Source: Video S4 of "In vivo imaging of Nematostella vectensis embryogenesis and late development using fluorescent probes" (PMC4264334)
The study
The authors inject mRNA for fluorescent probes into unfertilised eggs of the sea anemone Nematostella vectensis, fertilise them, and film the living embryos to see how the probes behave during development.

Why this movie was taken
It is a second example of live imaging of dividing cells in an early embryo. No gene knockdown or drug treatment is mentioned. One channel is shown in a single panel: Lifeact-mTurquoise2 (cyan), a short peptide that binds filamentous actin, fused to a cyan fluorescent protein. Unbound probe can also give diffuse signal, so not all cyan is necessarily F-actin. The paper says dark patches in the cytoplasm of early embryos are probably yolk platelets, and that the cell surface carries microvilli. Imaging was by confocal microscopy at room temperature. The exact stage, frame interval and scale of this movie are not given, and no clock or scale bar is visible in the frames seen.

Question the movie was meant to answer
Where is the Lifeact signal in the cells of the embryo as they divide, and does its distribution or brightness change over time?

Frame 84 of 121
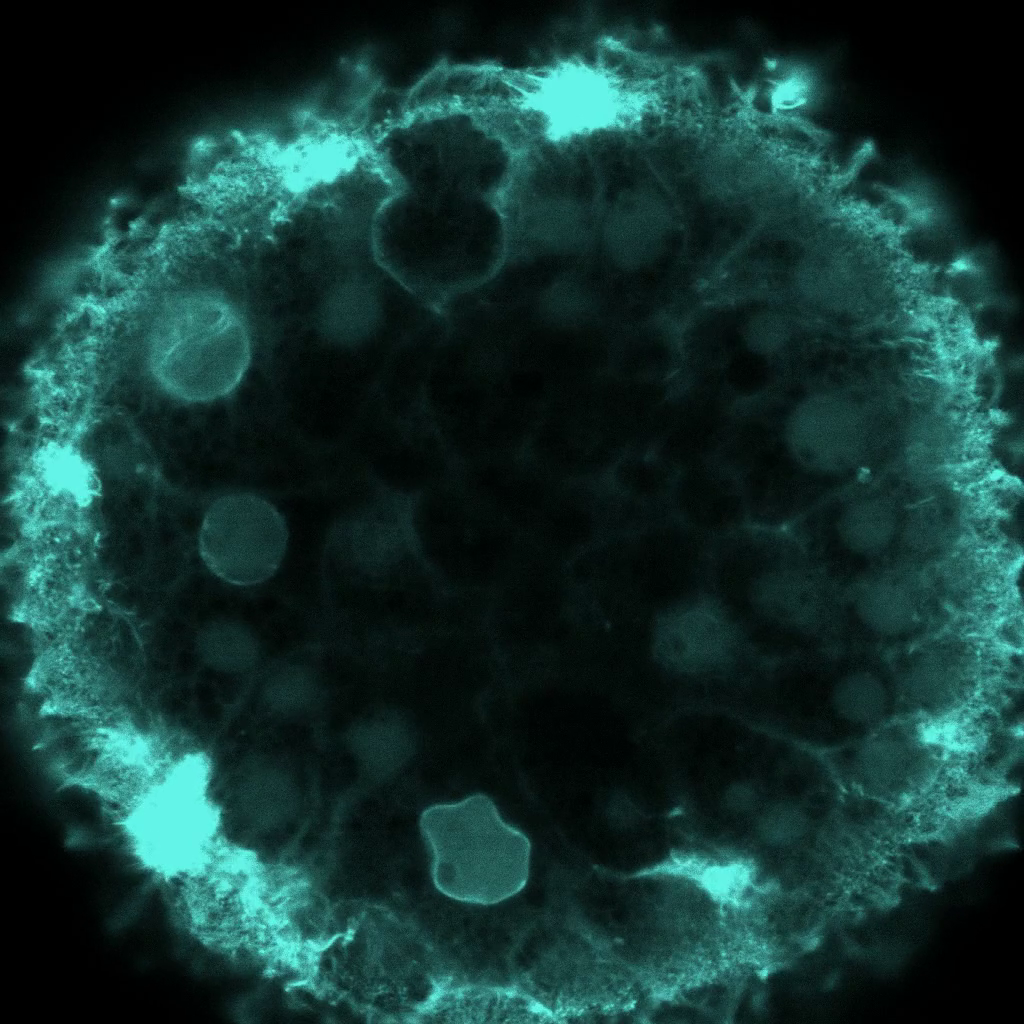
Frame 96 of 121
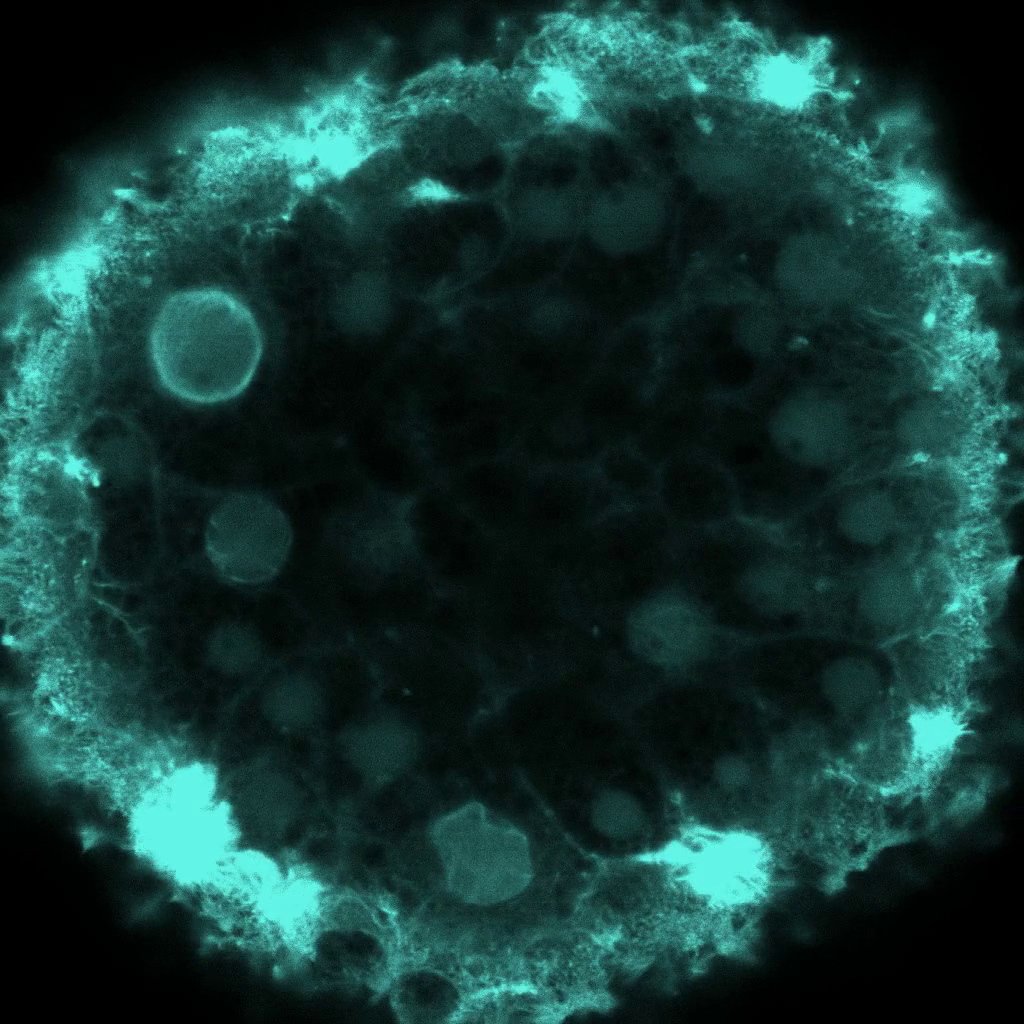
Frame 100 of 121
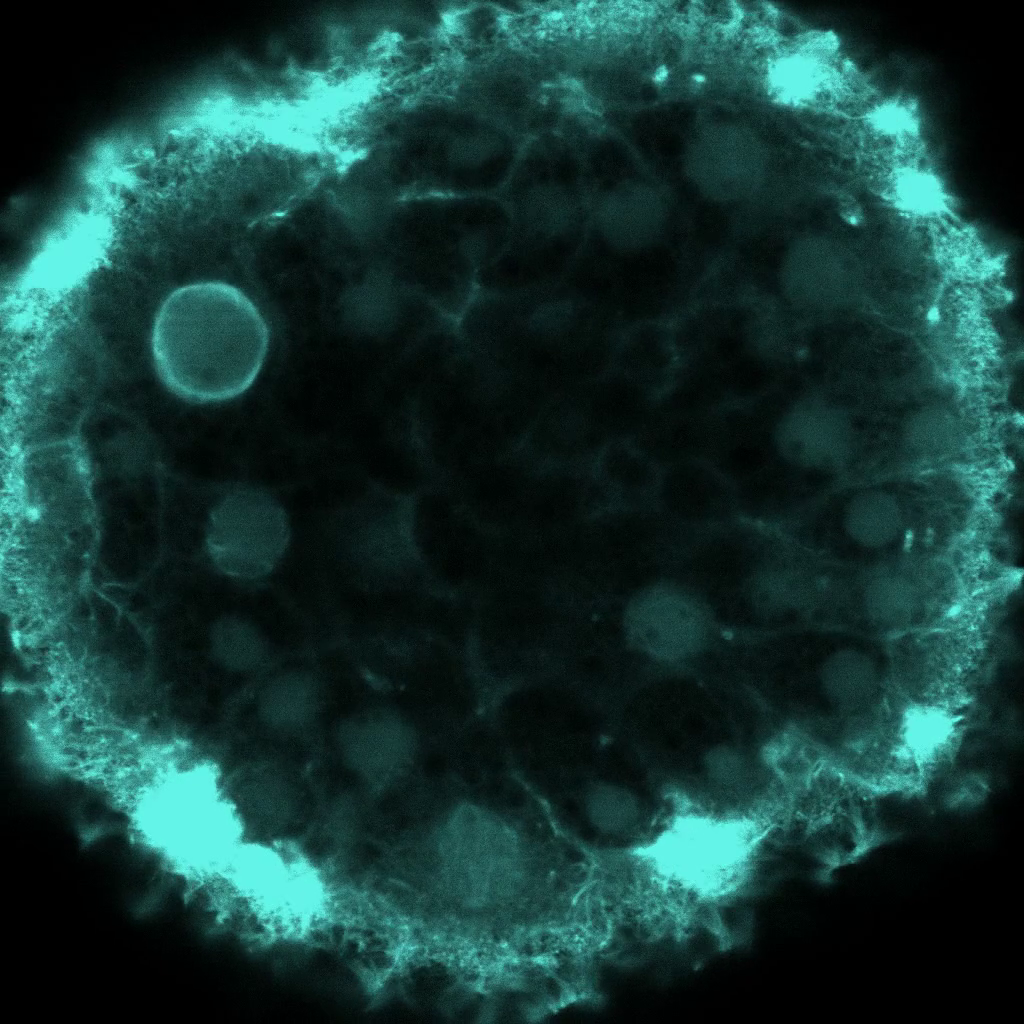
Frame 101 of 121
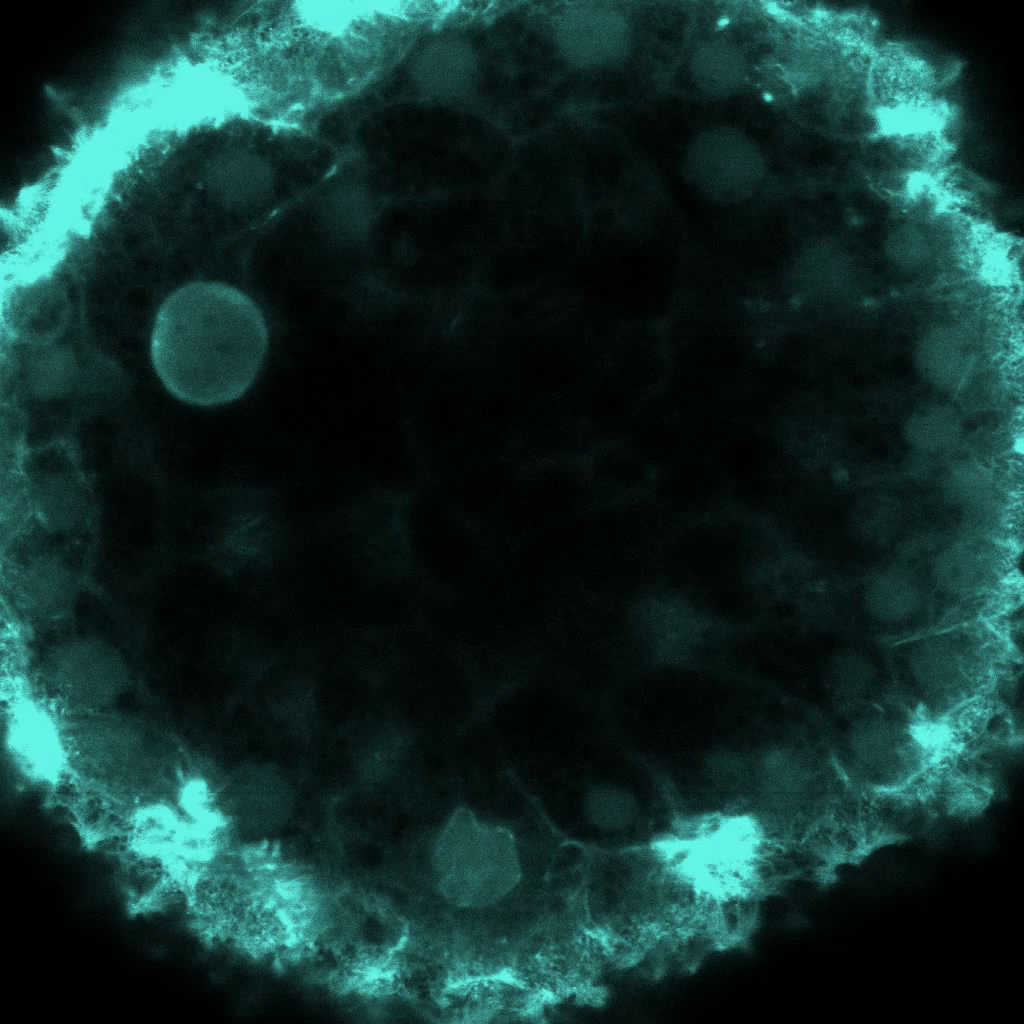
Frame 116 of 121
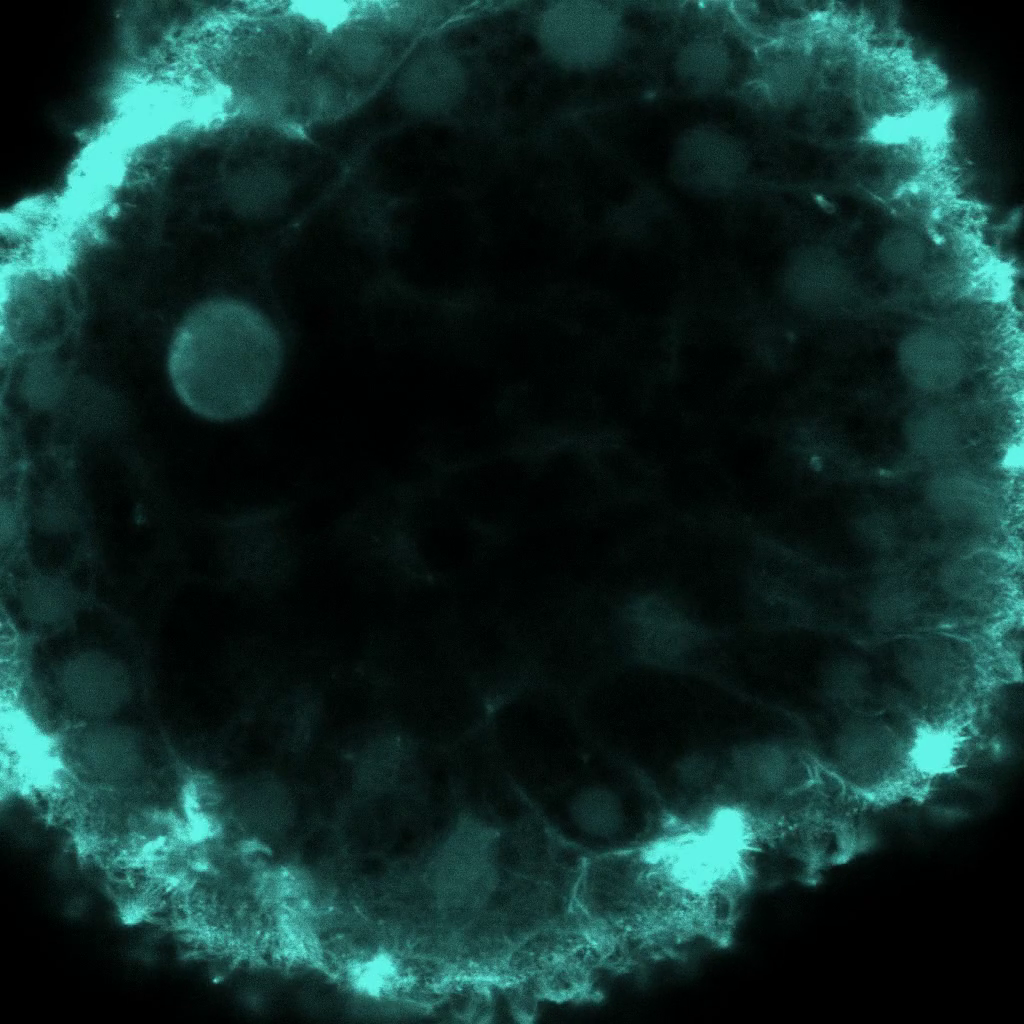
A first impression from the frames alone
A smooth nucleus becomes star-shaped within a few frames and stays scalloped without visible mitosis. Seen: the nucleus is round at frame 79, has several regularly spaced lobes by frames 83-84 and looks somewhat smaller by frames 93-96. It keeps a lobed outline at frames 101-103, then becomes ragged. It retains diffuse probe, and no rounded cortex appears. Nuclei that broke down elsewhere crumpled and vanished in a few frames. Inference: inward forces at several points (actin cables or microtubules), loss of nuclear volume with excess envelope, a checkpoint-delayed prophase, or early cell death could each make this shape. The regular lobes suggest discrete anchor points and not random collapse.

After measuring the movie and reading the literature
One nucleus buckles slowly without visible division
In a young sea anemone embryo, one large nucleus brightens at its edge and buckles as nuclei normally do before division, but more slowly than six neighbouring nuclei, and its cell shows no division in the filmed plane by the end of the film.

Mitotic entry, stalling and cause cannot be tested here: the film has one channel, one plane and no DNA, tubulin or envelope marker. What follows concerns one nucleus in one embryo.

When a Nematostella blastomere divides, Lifeact signal brightens around its nucleus, the nucleus buckles, and within minutes the envelope is gone and the cell rounds. The source paper describes this, and its Figure 3 shows a lobed nucleus. The flagged nucleus starts along what looks like the same path, slowly.

The shape change is real. The nucleus is smooth until frame 78 and dents from frame 80. By frame 92 its sectioned area has fallen 29% and its perimeter 9%. A smooth nucleus elsewhere keeps its size and brightness through frame 94, so focus drift does not explain the dents. The lobes are not regularly spaced: three stable dents lie on the deep and lateral sides.

A rim pulse accompanies it. Rim brightness relative to nucleoplasm climbs from 1.07 to 1.33 over frames 72-82 and is lost by 96; streaks then cross the nuclear area. Six of six other nuclei followed into breakdown go faster, from rim or dent to dissolution in roughly 4-10 frames. The star nucleus keeps folds and a continuous rim for about 14 frames, and 40 frames after denting its cell is neither rounded nor dark in this plane.

I read this as slow, incomplete mitotic entry, at about 60%. Several results count against certainty. A rim alone does not mean mitosis: two other nuclei carry rims for tens of frames without dividing. The pulse is no stronger than in three controls, and the nucleoplasm rise is smaller. Focus shifts after frame 95 and jumps at 101, so breakdown could have happened with the spindle out of view. Extra asters are possible, and the rim is brighter at the dents, but no aster was shown and a normally dividing nucleus also has a three-pointed fold. Damage or early death is not excluded.

The kind of event is known. The source reports folding before breakdown; its supplement mentions variation in folding, but that panel could not be seen because the listed file decodes as another movie. In starfish oocytes, blocking the actin shell leaves a folded envelope that persists; PLK1-inhibited mammalian cells sit in prolonged prophase. What is left as new is a single untreated cnidarian nucleus doing this slowly: a lead, not a finding about the species.

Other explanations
1. Three or more asters each denting the nucleus, e.g. after failed cytokinesis (about 15%). FOR: three stable dents; the paper says deformation starts at presumptive centrosomes; rim is brighter at dents (72 against 52 at frame 84, 62 against 54 at 90). AGAINST: normally dividing nucleus C shows a three-pointed fold at frame 41; no aster zone was demonstrated (too few pixels before frame 90; 38-39 against 24-26 at 92-94, which blur could give), while the large normal nucleus showed one at its dent.
2. Volume loss with excess envelope (about 10%; may be part of the main explanation). FOR: area falls more than perimeter. AGAINST: perimeter also falls; one plane cannot give volume.
3. Early death or light damage (about 15%). FOR: no division follows; two other rim-marked nuclei also persist without dividing. AGAINST: no blebbing or fragmentation by frame 120; a neighbour enters mitosis at 74-86; authors report no detectable phototoxicity.
4. Oblique cut or focus drift alone (about 5% for frames 79-94). AGAINST: left control unchanged, dark intranuclear spot in view to about frame 90. Drift does affect frames after 95.
5. Lasting scalloped interphase nucleus (about 5%). AGAINST: rim pulse and later streaks. FOR: no division seen, and rims can last without division.
Percentages overlap because 1 and 2 can act within the main explanation.

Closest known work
Nearest: PMC7028370 (starfish oocytes, opened at keyword passages). Blocking the actin shell leaves a nucleus that still collapses, with envelope that ruffles and folds and large folded pieces lasting long after normal breakdown; it cites the Nematostella paper as showing a similar shell. Same: actin shell, folding, slow rupture. Differs: oocyte and experimental block; here a rim signal is present.
PMC4264334 (source, opened): same flash and folding; there the cell finishes within minutes and divides.
PMC11962124 (PLK1-inhibited mammalian cells, opened at keyword passages): prolonged prophase-like state with intact envelope. Differs: drug, hours long, no star shape in passages read.
PMC7262599 and PMC7948514 (abstracts only): perinuclear prophase actin; replication forks delaying breakdown.
Six searches found no slow star-shaped prophase nucleus in a cnidarian. Left as new: one untreated blastomere nucleus showing the slow version.

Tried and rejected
- Regular lobe spacing: rejected, dents are mostly on one side.
- Focus drift as the cause of denting: rejected for frames 79-94; not rejected after 95.
- Leak of nuclear probe into cytoplasm: star-cell cytoplasm brightens over frames 90-99, but the neighbouring region does too (26 to 51), so it is probably focus.
- Stronger-than-normal flash: no, peak ratio is equal or lower than in three controls.
- Upper-left nucleus as a measured control: segmentation failed against bright cortex before frame 96; by eye only.
- The left-nucleus seed in a check was misplaced and is ignored; corrected in a check.
- Outlines of control C include cell borders (solidity 0.76-0.87); its images are relied on for shape, its rim ratio only roughly.
- Aster brightness at dents: too few pixels before frame 90.

